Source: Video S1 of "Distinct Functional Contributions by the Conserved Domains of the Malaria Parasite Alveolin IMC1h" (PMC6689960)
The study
IMC1h belongs to the alveolins, proteins of the membrane skeleton under the surface of the parasite's motile stages. In the rodent malaria parasite Plasmodium berghei, the authors replace the imc1h gene with GFP-tagged versions that are full-length or lack one of two conserved domains, then compare cell shape, tensile strength, motility and infectivity.

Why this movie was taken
It is the reference for the ookinete motility assay, showing a representative ookinete (the elongated stage formed in the mosquito midgut) of the IMC1h/GFP line, which expresses full-length IMC1h fused to GFP. Neat ookinete culture was mixed with an equal volume of Matrigel, sealed under a cover slip and left to set for 30 min. Single panel, grey transmitted-light image; no fluorescence is shown. The paper does not identify the other cells in view. For motility measurements, images were taken every 10 s over 10 min, which fits the 61 frames here; there is no printed clock or scale bar.

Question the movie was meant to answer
Does the ookinete change position, orientation or shape in the gel over time, and if so, how?

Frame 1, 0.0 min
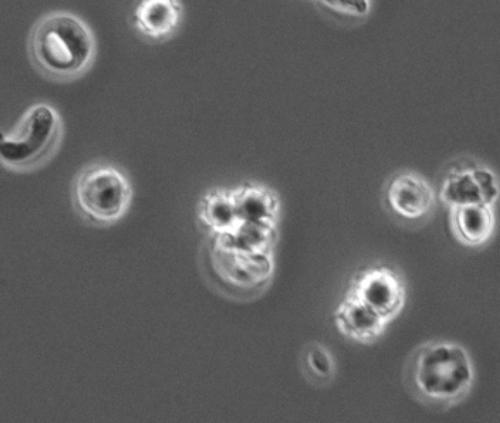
The crescent-shaped cell at the edge of the field is most likely the ookinete, the stage that must leave the blood meal and cross the mosquito midgut wall. It has no cilia or flagella. Work on ookinetes and related parasites indicates that it glides: apical organelles called micronemes secrete adhesins such as CTRP, and actin and myosin A, working between the plasma membrane and the inner membrane complex, pull them rearward so the cell advances. Beneath that complex, alveolins including IMC1h form a filament network that, with subpellicular microtubules, maintains the cell's shape and stiffness. Matrigel gives the parasite a three-dimensional matrix to grip, so the assay asks whether a pellicle built with full-length IMC1h/GFP supports productive movement.

At the start the ookinete is already elongated and strongly bent, with a rounded end inside the field and the other cut off by its edge, so the cell has built its polarised form. Dark granules in its body may be haemozoin pigment. One frame cannot show whether it is gliding, or which end is apical. The round, granular and clustered cells are probably host blood cells and other parasite stages from the unpurified culture; if they stay put, they will serve as landmarks separating active gliding from drift.

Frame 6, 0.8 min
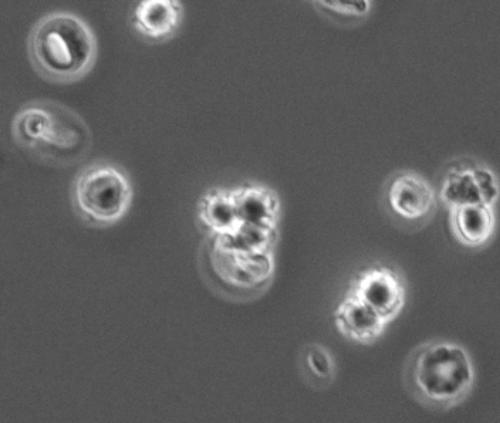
The ookinete is gliding actively through the gel along a curved, three-dimensional path. Its neighbours stay in place, so neither drift nor gel flow explains the movement. The end previously cut off by the field edge is drawn inward, while the opposite, rounded end goes out of focus first. By 0.8 min a blurred stretch of body points away from the edge, and a ring-like profile beside it probably marks where the bent body runs steeply through the focal plane. This order suggests that the rounded end leads and is apical, with the rest following.

The cell's apparent shortening is therefore probably tilt out of the focal plane rather than contraction, though some flexing is possible. In other studies, ookinetes corkscrew through Matrigel, as expected when rearward adhesin traction acts along a curved, chiral pellicle. The turn here fits that, but less than a minute cannot establish a helix. Full-length IMC1h/GFP is at least compatible with movement and turning.

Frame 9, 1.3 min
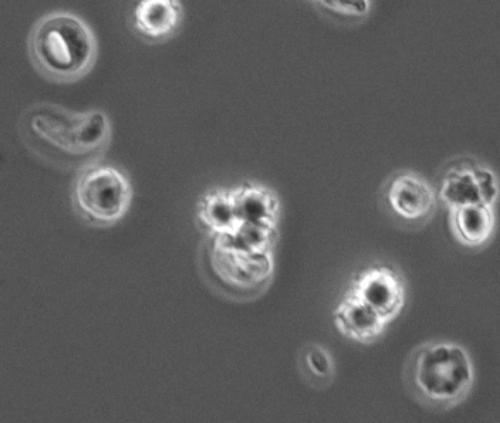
The ookinete keeps gliding inward and brings its front back into the focal plane. The end pointing away from the field edge advances first. The ring-like profile at the rear then breaks up by 1.2 min, and by 1.3 min almost the whole crescent lies in view, tapered behind and broad in front. The recovered length supports the earlier reading that the shortening was tilt rather than contraction.

The front has now curled away from the round cell beside it and become dark and granular, as the whole body was in focus at 0.0 min, while the rest stays pale and haloed. The front has therefore probably re-entered the focal plane ahead of a body that still lies at another depth, though pigment could contribute. At 0.2 to 0.5 min the front was also the first part to leave focus, so changes of depth seem to be led by the front and passed back along the cell, as expected if a stiff, curved body turns about its axis while advancing. Rearward adhesin traction along a chiral pellicle would drive both motions, and the alveolin network probably helps preserve the crescent under that load. One partial turn still does not prove a helix. The neighbours remain fixed, so the gel is holding.

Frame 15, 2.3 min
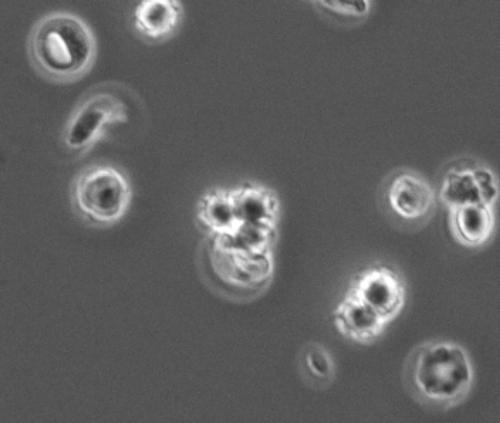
The ookinete keeps gliding and rolls as it goes, which is the strongest sign so far of corkscrew movement. Its front first swings away from the round neighbour, while the rear blurs and is drawn in by 2.0 min. A paler tip then emerges beyond the dark stretch and hooks over, so by 2.3 min the hollow of the crescent faces the opposite side. A stiff, bent cell turning about half a rotation would reverse its projected curvature this way. Active bending could contribute, but the stepwise loss of focus along the body favours rotation.

The dark stretch shifts from the front to the rear of the visible body yet stays in nearly the same place in the gel. It therefore probably marks where successive parts of the cell cross the focal plane, more than a fixed pigment cluster. The ookinete's net advance is only a fraction of its length, since part of its path is probably in depth. Traction presumably continues along a chiral route, with the pellicle holding the bend.

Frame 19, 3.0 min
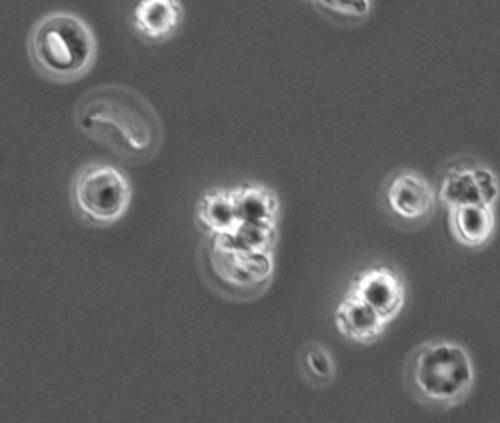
The ookinete keeps gliding and curves round toward the open gel beside its round neighbour, moving to a different depth as it goes. The broad front extends and swings round first. The rear then follows, drawn up roughly along the track the body had occupied, as expected if adhesins gripping the matrix are carried rearward along the pellicle.

The dark stretch shrinks from its front edge backward to a spot at the rear tip by 3.0 min, while the rest of the crescent turns pale with a wide halo. This supports the focal-plane reading: successive parts of the body probably leave that plane front to rear, although the remaining spot could be pigment.

The hollow still faces the same side as at 2.3 min, so no further reversal has occurred. The tight hook opens into a shallower crescent, probably mostly through changing tilt, though some flexing cannot be excluded. Corkscrew motion remains likely, and the IMC1h/GFP cell stays elongated and curved throughout.

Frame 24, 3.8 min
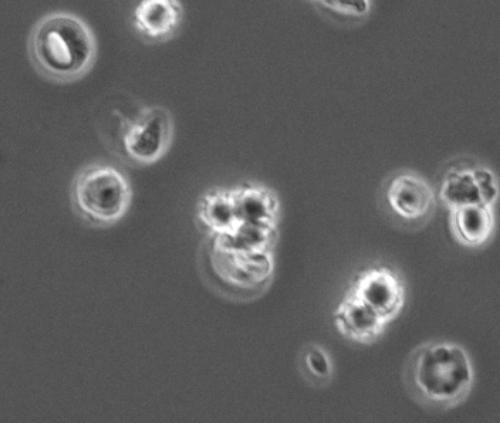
The ookinete keeps gliding and turns through another part of its corkscrew. Its front, pale at 3.0 min, becomes a rounded, dark-centred profile by 3.3 to 3.5 min, probably because that end now passes steeply through the focal plane. The profile then lengthens into a granular wedge pointing away from the round neighbour, while the rear thins to a faint tail and is drawn toward it. The dark spot at the rear tip fades within 10 s as the tip itself blurs, so it could be either pigment leaving focus or a purely optical effect of the tapered end.

The body now bends the other way, its hollow facing away from the round neighbour. This second reversal brings back an arrangement like that at 1.3 to 1.8 min, so the cell has probably made about one rotation in 2 to 2.5 min. Repetition favours a stiff, curved pellicle driven along a chiral path over random flexing, although a bend at the front could contribute. The neighbours stay put, so the gel still gives the adhesins firm purchase.

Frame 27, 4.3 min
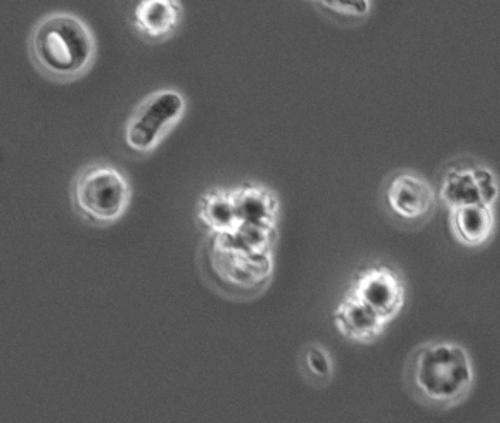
The ookinete keeps gliding away from its round neighbour, and its rear follows its front through the bend. The dark front extends steadily toward the open gel, while the faint tail shortens and disappears by 4.2 min. A pale, rounded profile remains at the rear, probably the trailing part still running steeply through the focal plane, although a vacuole is possible. The rear swings into line behind the front instead of being pushed sideways, as expected if adhesion sites stay fixed to the matrix while the motor carries the body past them.

By 4.3 min nearly the whole visible body is in focus as a short, thick bean, with its shallow hollow now facing the clustered cells. That is a third change of curvature, this time about half a minute after the last, against well over a minute between the first two. Either the rotation is uneven, or the axis of roll is tilted to the focal plane so that one side of the bend is shown for longer than the other. The straighter outline probably reflects the bend lying partly in depth, but some flexing of the pellicle cannot be excluded. The neighbours remain fixed.

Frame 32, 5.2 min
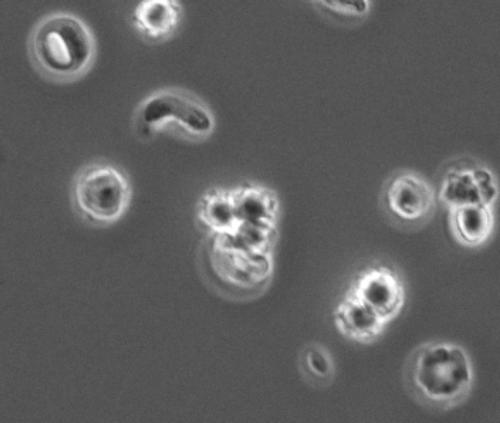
The ookinete keeps gliding and turns sharply, so its front now heads across the open gel past the clustered cells instead of away from them. The front leads: it begins to pale by 4.7 min and has left the focal plane by 4.8 min, curves round while blurred, then returns as a dark, rounded end by 5.2 min. The rear draws up only slightly behind it, so much of this interval goes into reorientation and movement in depth.

The hollow deepens but faces the same side, so there is no new reversal. With most of the crescent back in focus, its bend probably now lies nearly flat, as rolling of a stiff, curved pellicle would produce, though flexing could add to it. A dark spot returns at the rear tip by 4.8 min alongside a pale, haloed front, much as at 3.0 min, which supports a repeating corkscrew of roughly two minutes. The pale rear profile of 4.3 min shrinks by 4.5 min and is gone by 4.7 min as the rear narrows and darkens, which favours a tilted end over a vacuole, although a vacuole could also leave focus.

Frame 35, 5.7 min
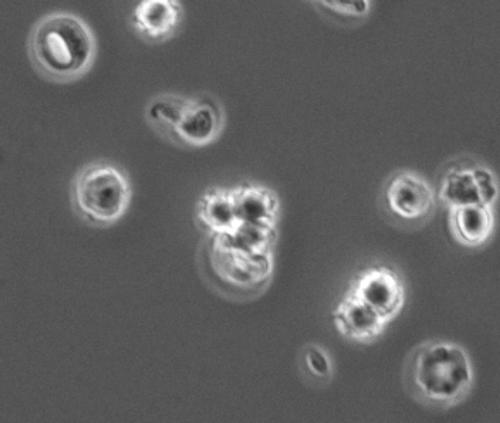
The ookinete keeps rolling and now turns its front steeply through the focal plane, so most of its movement is probably in depth, with only a slight advance across the gel. Within 10 s the front changes from a slender end to a rounded, granular profile. By 5.7 min a faint curved border arches beyond it, away from the clustered cells, probably marking body that continues out of focus. The rear draws forward slightly and thins to a narrow, dark-tipped strip.

The rounded front appears as the dark spot at the rear tip disappears, repeating the sequence seen around 3.3 to 3.5 min. That recurrence strengthens the case for a corkscrew with a period near two minutes, as chiral adhesin traction on a stiff, curved pellicle would produce. Local swelling or active bending could also broaden the front, but repetition favours rotation. The hollow has become shallow without clearly reversing, and the fixed neighbours again exclude drift.

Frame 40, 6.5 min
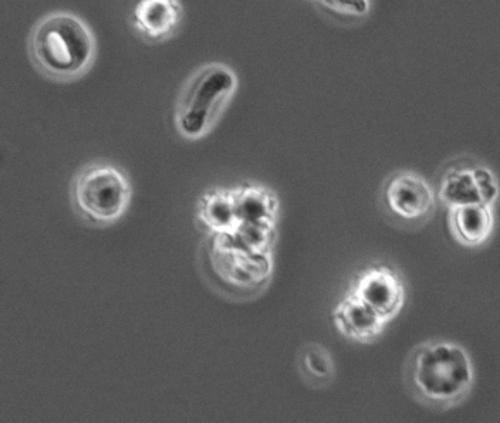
The ookinete completes another turn of its corkscrew and brings its front back into the focal plane, now heading away from the clustered cells. From 5.8 min the rounded front lengthens into a dark wedge and then a finger, filling the faint arched border seen at 5.7 min. That border was therefore probably the front of the body, out of focus. Meanwhile the rear blurs and is drawn in through the bend, and by 6.3 min almost nothing trails outside the main outline.

By 6.5 min the body is a thick, granular bean in focus. Its hollow has switched to the side facing the open gel, after a notch on the opposite side at 5.8 to 6.0 min. The order of rounded profile, wedge, lost tail and bean repeats that of 3.5 to 4.3 min, about 2.2 min later. This recurrence makes rotation of a stiff, curved pellicle the likeliest account, though some flexing at the bend remains possible. The larger neighbours keep both position and focus, so the change belongs to the parasite.

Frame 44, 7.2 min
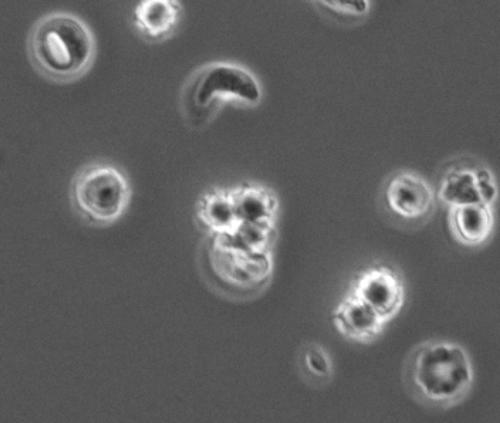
The ookinete keeps gliding and swings its front through a tight turn, from heading away from the central cluster to heading across the open gel. The front extends steadily and stays in focus, while the rear narrows, shows a dark tip at 7.0 min and blurs by 7.2 min, having barely moved. The body thus lengthens in projection from a bean to a deep crescent, probably because its bend rolls into the focal plane, though active flexing could tighten it.

The hollow deepens on the same side, without reversing. The bean followed half a minute later by a dark rear tip echoes 4.3 to 4.8 min, supporting a cycle near 2.2 min. However, the front then left focus and now the rear does, so the path's tilt in depth varies between turns, perhaps with uneven grip on the matrix. The spot's return at the same end makes pigment carried in and out of focus more plausible.

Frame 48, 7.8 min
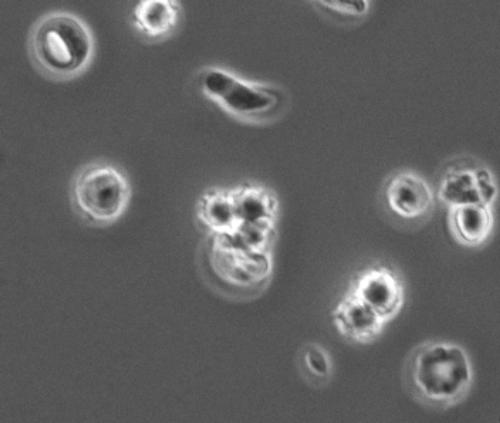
The ookinete glides through the bend it made at 7.2 min and starts another reversal of curvature, front first. Its rear moves most: the blurred tail is drawn up along the path the body had occupied and is almost gone by 7.7 min. The rear then appears as a dark, rounded end in focus, as expected if adhesins hold the matrix while myosin carries the body past them. The front advances less and tilts out of focus, leaving a faint border beyond its tapered tip.

By 7.7 min the rear half is still hollow toward the central cluster while the front bends the opposite way, and by 7.8 min the front's bend dominates. A rigid crescent lying in one plane could not project as an S, so the body is probably twisted like a short helix or flexes somewhat, a refinement of my stiff-crescent account. The front's exit from focus loosely echoes 5.7 min, compatible with the two-minute cycle. The pale band between two dark stretches is ambiguous: nucleus, pigment-free cytoplasm or focus.

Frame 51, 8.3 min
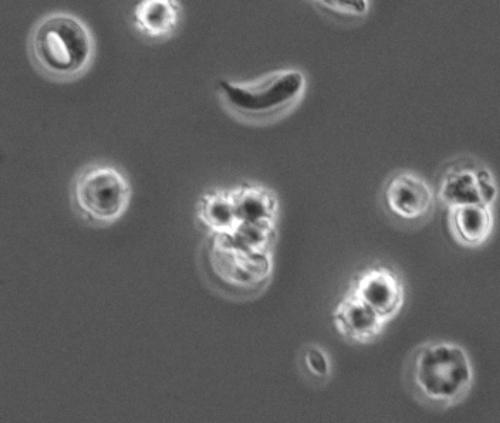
The ookinete completes the reversal begun at 7.8 min, front first, and glides on across the open gel while its front curves away from the central cluster. By 8.0 min the S-shape has given way to a single crescent hollow on the side away from that cluster. The faint border ahead of the tapered tip then fills with dark cytoplasm, so by 8.3 min the front is a rounded, granular end in focus. As at 5.7 to 6.5 min, that border was probably the out-of-focus front.

The rear is drawn forward and narrows from a rounded end to a thin, dark point, probably by rolling out of a steep tilt. The S-shape's brief life fits a twisted body seen at one angle during rotation, although flexing at the front remains possible. The pale band vanished within 10 s, so it was more likely a tilt effect than a nucleus or fixed pigment-free zone. The whole body moves forward by nearly a quarter of its length, faster than its average until now. With most of the cell in focus, more of the motor's work is probably showing as advance across the gel, not as movement in depth.

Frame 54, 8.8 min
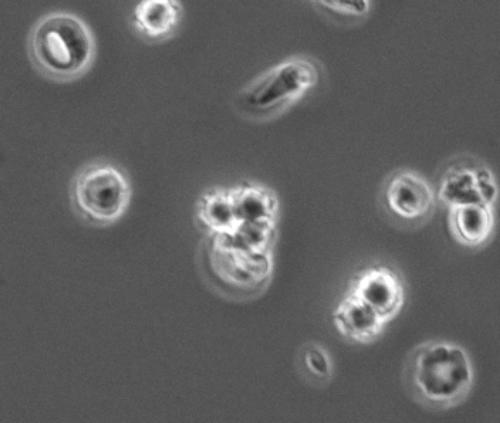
The ookinete glides on and turns its front steeply through the focal plane, while its rear catches up through the bend. The rear tip is drawn along the curve the body occupied at 8.3 min, moving about twice as far in projection as the front and blurring as it goes. The crescent loses its hollow and becomes a short, nearly straight wedge, as expected if adhesins hold the matrix while myosin carries the body past them. The shortening is therefore probably tilt plus this follow-through, though some flexing is possible.

The front's dark end stays almost in place while a pale, rounded cap grows beyond it from 8.5 min. The cap probably marks front body leaving focus, seen nearly end-on; a vacuole is less likely, as the cap builds while the body turns. The closest earlier match is the pale cap at 2.0 to 2.2 min, with the paling front of 4.5 to 5.0 min next. Those lie about three and two turns back, so the corkscrew has kept a period near 2.2 min. The dark, rounded fronts of 3.5 and 5.7 min belong to the opposite half of the turn. The neighbours remain fixed.

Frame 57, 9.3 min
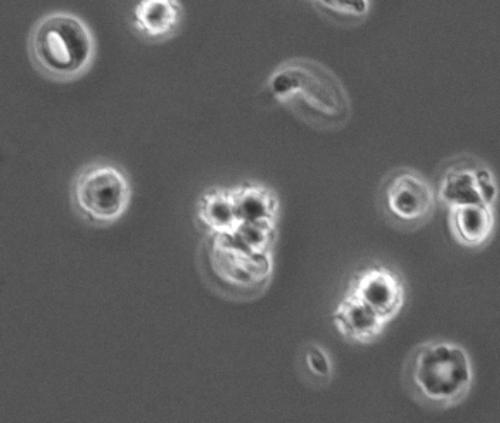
The ookinete glides through another tight turn, its front emerging from the steep tilt seen at 8.8 min and curving round toward the round cells across the gel. The pale cap lengthens steadily into a broad, haloed front by 9.3 min, so it was advancing body out of focus and not a vacuole. The rear is drawn up through the bend, leaving only a faint blur behind it. Both ends advance by roughly half the visible length, more than in the half minute before 8.3 min, so more of the path now probably lies across the gel than in depth.

The hollow now faces the central cluster again, as it did before the reversal at 7.8 to 8.3 min. The pale front hooking over behind its cap repeats 2.0 to 2.5 min. The rear is now a dark, rounded end, close to the dark rear tips of 3.0, 4.8 and 7.0 min, although at 7.0 min the front was in focus and here it is not. The spacing of 1.8 to 2.3 min keeps to a corkscrew of about two minutes whose tilt in depth differs between turns. Chiral adhesin traction on a pellicle that stays curved would explain this, though flexing at the bend remains possible.

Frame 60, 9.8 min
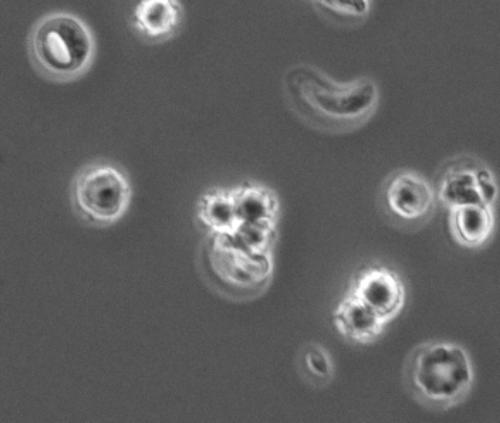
The ookinete rolls through another reversal of curvature and keeps gliding, its front now curving away from the central cluster instead of toward the round cells across the gel. The front returns to focus first, as a dark finger at 9.5 min, while the rear still hooks the other way. This brief S gives way by 9.7 min to one crescent, hollow on the side away from the cluster and deeper by 9.8 min.

The S-then-crescent sequence repeats that of 7.8 to 8.0 min, about 1.7 min later. That favours a twisted, shape-holding pellicle turning on a loose corkscrew of roughly two minutes, although some flexing remains possible. The dark rear spot fades as the front darkens, which fits focus passing along the body, though pigment may contribute. The front advances about a third of the visible length and the rear follows.

Near the end of the assay, full-length IMC1h/GFP remains compatible with sustained gliding; judging its contribution needs the domain-deletion lines.

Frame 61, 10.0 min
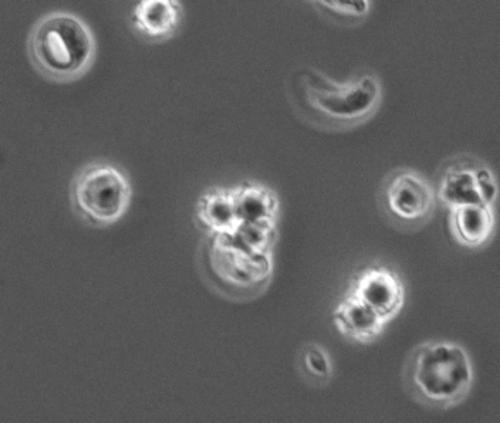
The ookinete is still gliding at the end of the assay, drawing its rear into the bend while its front curls further away from the central cluster. In this last step the blurred rear moves in by roughly a tenth of the visible length and fades, while the front gains only a little ground. This again fits adhesins holding the matrix as myosin carries the body past them. The front narrows to a hooked tip with a small dark granule, and dark cytoplasm gathers in the body behind it. Rolling through the focal plane probably explains most of this, although the tip may also flex. The hollow keeps its side, so there is no new reversal.

Over ten minutes the cell changed position, heading and projected curvature repeatedly among fixed neighbours, most likely by corkscrew gliding. It stayed elongated and curved, so full-length IMC1h/GFP is compatible with sustained motility, but one cell in one focal plane cannot establish handedness, true speed or IMC1h's role.

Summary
Ookinetes glide without cilia. In other work, secreted adhesins grip the surroundings and actin–myosin A beneath the plasma membrane carries them rearward, while alveolins and microtubules keep the pellicle curved and stiff. Here, the ookinete entered from the field edge and passed its round neighbour and the central cluster, while these cells stayed in place. Its projected curvature reversed by 2.3 min, and it had probably completed one rotation by 3.8 min. Whole outlines then recurred about every 2.2 min: rounded, steeply tilted fronts, beans, deep crescents and dark rear tips returned in the same order, though their depth varied. In other work, wild-type ookinetes loop about every 1.6 ± 0.4 min in Matrigel (PMC4286792). The front usually led and the rear was drawn through the bend behind it, as expected if adhesion sites stay fixed to the gel. Brief S-shapes at 7.7–7.8 and 9.5 min suggest a twisted or slightly flexible body. It was still gliding at 10.0 min, so the cell expressing full-length IMC1h/GFP sustained movement throughout the assay.

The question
Position is answered clearly: between 0.0 and 10.0 min the ookinete advances a little over three full body lengths, or about four of its curved, foreshortened outlines, past fixed neighbours, so it moves actively. Orientation also changes clearly. Its hollow switches sides repeatedly, as between 3.0 and 8.3 min, and its front tilts through focus at 5.7 min, most likely because it corkscrews. Shape is only partly answered. The projected outline varies from crescent to rounded profile to S, but rotation and tilt probably explain most of this, and the crescent returns at 8.3 and 10.0 min. A single focal plane cannot exclude flexing or establish handedness. Ookinetes lacking IMC1h still glide but lose helical motion, with none of 39 tracks helical (PMC4286792), so the repeating roll here fits a working full-length fusion. In the companion movies single Δ1 and Δ2 ookinetes also glide, but with bulged or waisted outlines; one cell per line cannot settle what each domain contributes.

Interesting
First, the ookinete's local turns largely cancel, leaving a nearly straight net track from which it strays by less than a fifth of its length. Its tight turns may therefore be loops around a helix axis, not lasting changes of heading. I am confident of the track and fairly confident of the helix, given the steady period. Three-dimensional tracking of many cells would test it.

Second, the ookinete gains ground unevenly: each turn carries it about half to three-quarters of a body length until about 7.8 min, then about one body length in the last turn, while the period stays near two minutes. The helix axis may have tilted into the focal plane, or grip or motor output may have increased. An unchanged rotation rate makes me favour tilt, weakly. Volumetric imaging with beads in the gel could separate true speed from traction.

Third, a dark spot recurs at the rear tip (3.0, 4.8, 7.0 and 9.5 min). It may be pigment held at the rear and carried through focus, or purely optical; I am unsure. Polarised light could identify haemozoin, and IMC1h/GFP fluorescence stacks could follow the pellicle itself, showing whether the S-shapes are twist or flexing.

